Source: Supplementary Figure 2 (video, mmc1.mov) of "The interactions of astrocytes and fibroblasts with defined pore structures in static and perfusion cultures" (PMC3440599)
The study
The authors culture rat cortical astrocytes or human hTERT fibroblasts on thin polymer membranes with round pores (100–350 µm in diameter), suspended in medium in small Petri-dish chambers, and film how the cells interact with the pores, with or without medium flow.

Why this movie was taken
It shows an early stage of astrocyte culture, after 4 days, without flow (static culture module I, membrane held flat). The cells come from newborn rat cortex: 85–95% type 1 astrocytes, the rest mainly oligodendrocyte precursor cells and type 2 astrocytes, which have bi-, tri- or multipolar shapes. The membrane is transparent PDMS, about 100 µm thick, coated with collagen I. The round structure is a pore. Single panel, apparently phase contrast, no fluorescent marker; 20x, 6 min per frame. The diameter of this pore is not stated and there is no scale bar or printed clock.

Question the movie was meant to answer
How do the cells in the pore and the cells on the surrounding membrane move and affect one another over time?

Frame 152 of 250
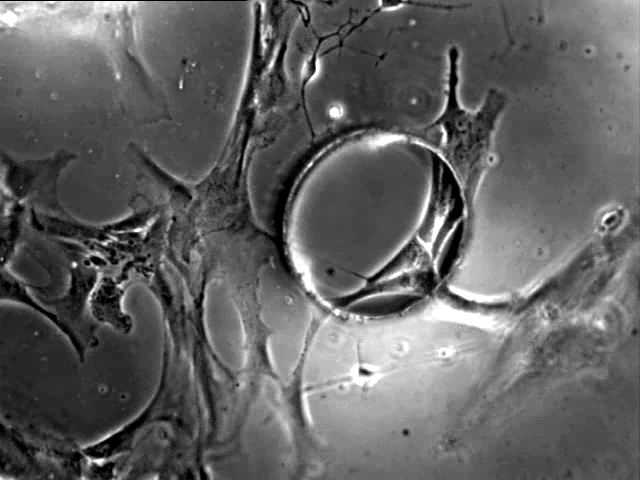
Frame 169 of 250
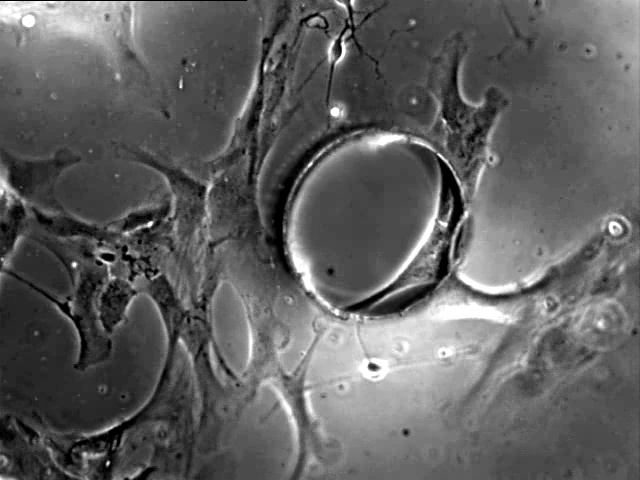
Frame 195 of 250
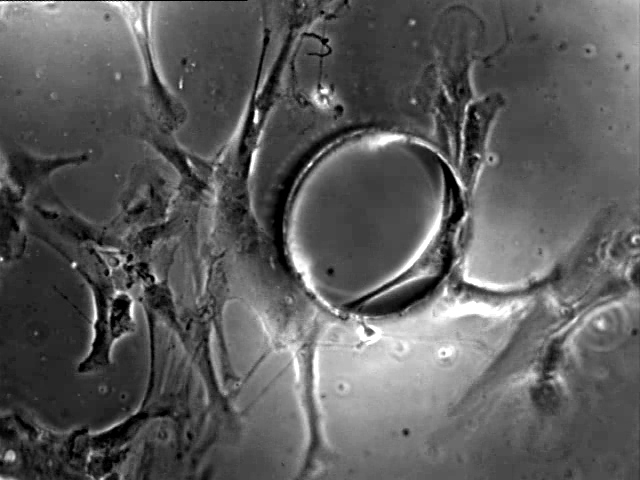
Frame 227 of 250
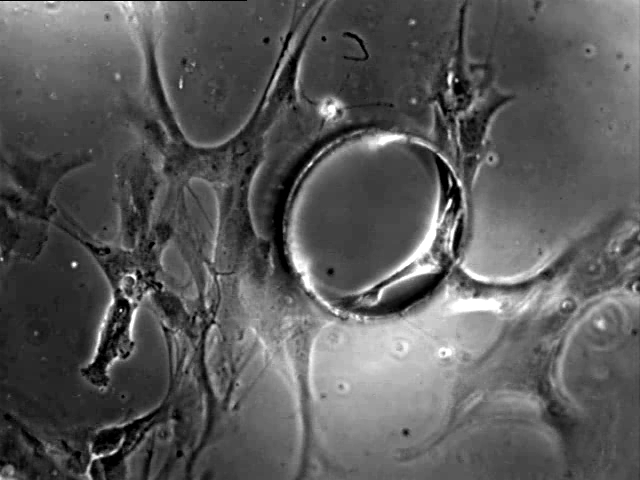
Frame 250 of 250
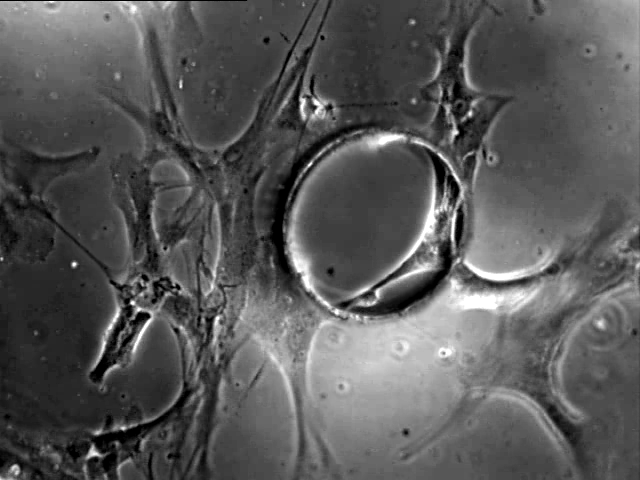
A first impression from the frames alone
Small cell slips over a sharp pore rim and settles on the astrocyte strand. Seen: a fine process appears inside the rim first, the bright body shrinks outside as a dark body grows directly opposite inside, and the cell then lies along the strand with a distinct bright-edged outline to the end. Inference: the suspended astrocyte strand serves as a substrate where the pore has no floor. The strand does not visibly detach or bow, so the newcomer may add little load. One event cannot show that the strand attracted the cell.

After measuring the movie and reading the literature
Small glial cell climbs onto a suspended cell
In one event, a small branched brain cell, possibly an oligodendrocyte precursor, sends a thin arm over the edge of a hole, moves its body in within about half an hour, and then shifts in step with a strand of another cell stretched across the hole.

This is one entry by one cell in one movie. No z-stack, lineage marker or comparison with empty pores exists, so adhesion to the strand, cell identity and attraction are not demonstrated.

A small phase-bright cell lies below the pore from the first frame. Around frame 143 it grows a thin process that meets the rim by about frame 160-170 and is visible inside by 188-192. The body approaches at about 12 µm/h, then crosses quickly: over frames 203-210 the bright body vanishes outside while a dark body grows directly opposite inside. The rim stays within 0.3 px, so this is real movement.

The cell does not simply settle. Between frames 222 and 232 its body moves about 23 µm along the strand, and by frame 236 most of that is reversed. At frames 230-234 a gap of about 15 µm, as dark as empty pore, separates it from the rim, so wall attachment alone is unlikely then. A process still runs over the rim to the membrane, so the cell could hang partly from its own anchors.

I tested coupling to the strand. Frame by frame, the cell's rim-facing edge moved in step with a distant part of the strand (r=0.53 over 37 steps; 0.64 over 26), while a dust speck in the pore did not (r=-0.01). Against this, the same soma before entry gave a weak r=0.25, and movement along the strand was not coupled. The test cannot say which moves which, nor exclude a shared anchor. Contrary to the first reader, the strand does shift, but along its whole length and no more than before entry. Its greater wobble after entry shrinks if a longer baseline is used. It says nothing about load.

I judge that an OPC-like or type 2 astrocyte-like cell entered by ordinary process-led migration and is partly supported by the strand, about 70% likely. Attraction is untested: another cell touched the bare rim and withdrew, but that is one against one. In the one other movie opened, 0 of 1 rim-arriving cells entered, under unlike conditions.

The paper says small glia enter and bridge pores early, but I found no mention of one using an astrocyte strand. The last panel of Fig. 5A already shows this cell inside, unremarked; labelled 1000 min, it matches about frames 216-226, so the printed timing conflicts with 6 min per frame. OPC movement on astrocytes is established. What is left as new is a single example in an unusual geometry.

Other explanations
1. Cell hung from its own anchors, with the strand merely overlapping in projection. For: a process runs over the rim. Against: step-by-step co-movement with the strand. About 20%, higher if both share one anchor.
2. Cell on the PDMS wall only. For: it touches the rim in projection at about frames 207-222. Against: about 15 px gap at 230-234 and a still rim. About 7% after frame 230; possible just after entry.
3. Strand attracted or pulled the cell in. For: the process meets the rim near the strand's left foot. Against: one event. A second, multipolar cell touched the bare upper rim with a process (frames 121-164), withdrew and did not enter; 1 against 1 shows nothing. Not testable.
4. Artefact or two unrelated cells. Against: stable rim, matched disappearance and appearance at one place. Under 3%.

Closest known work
Nearest opened: PMC3440599 (source). Same culture; small glia enter and bridge pores. New here: one sequence of entry beside, and moving with, an existing astrocyte strand.
PMC3868919 (review, opened at passages): OPCs adhere to astrocytes and use astrocyte-derived matrix as migration substrate, citing Schnadelbach 2000 and 2001 (not opened). Same principle; the passages read do not concern a suspended strand or pore.
PMC10937189 (opened at passages): glioma cells migrating on cultured astrocytes, N-cadherin dependent. Different cell, coverslip culture.
PMC5809563 (abstract opening only): glioma cells on suspended nanofibres; synthetic fibre.
PMC11790904 (abstract only): leading process extension then somal translocation in neurons.
PMC3764044 (abstract only): cells bridging scaffold pores.

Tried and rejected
Bright-pixel counts were dominated by changing background. A circle fit misplaced the lower rim by about 10 px, so its gaps were dropped for column profiles. The whole-template soma track gave r=0.75-0.77 with the strand across it, but the template may include strand edge, so only the rim-facing edge result is used; its frame-211 reading was a tracking failure and large jumps were excluded. Strand bending under load was rejected: the shift is similar along the strand and as large before entry. Increased wobble after entry is not used as evidence because it depends on the baseline window. mmc6 is not a fair control.

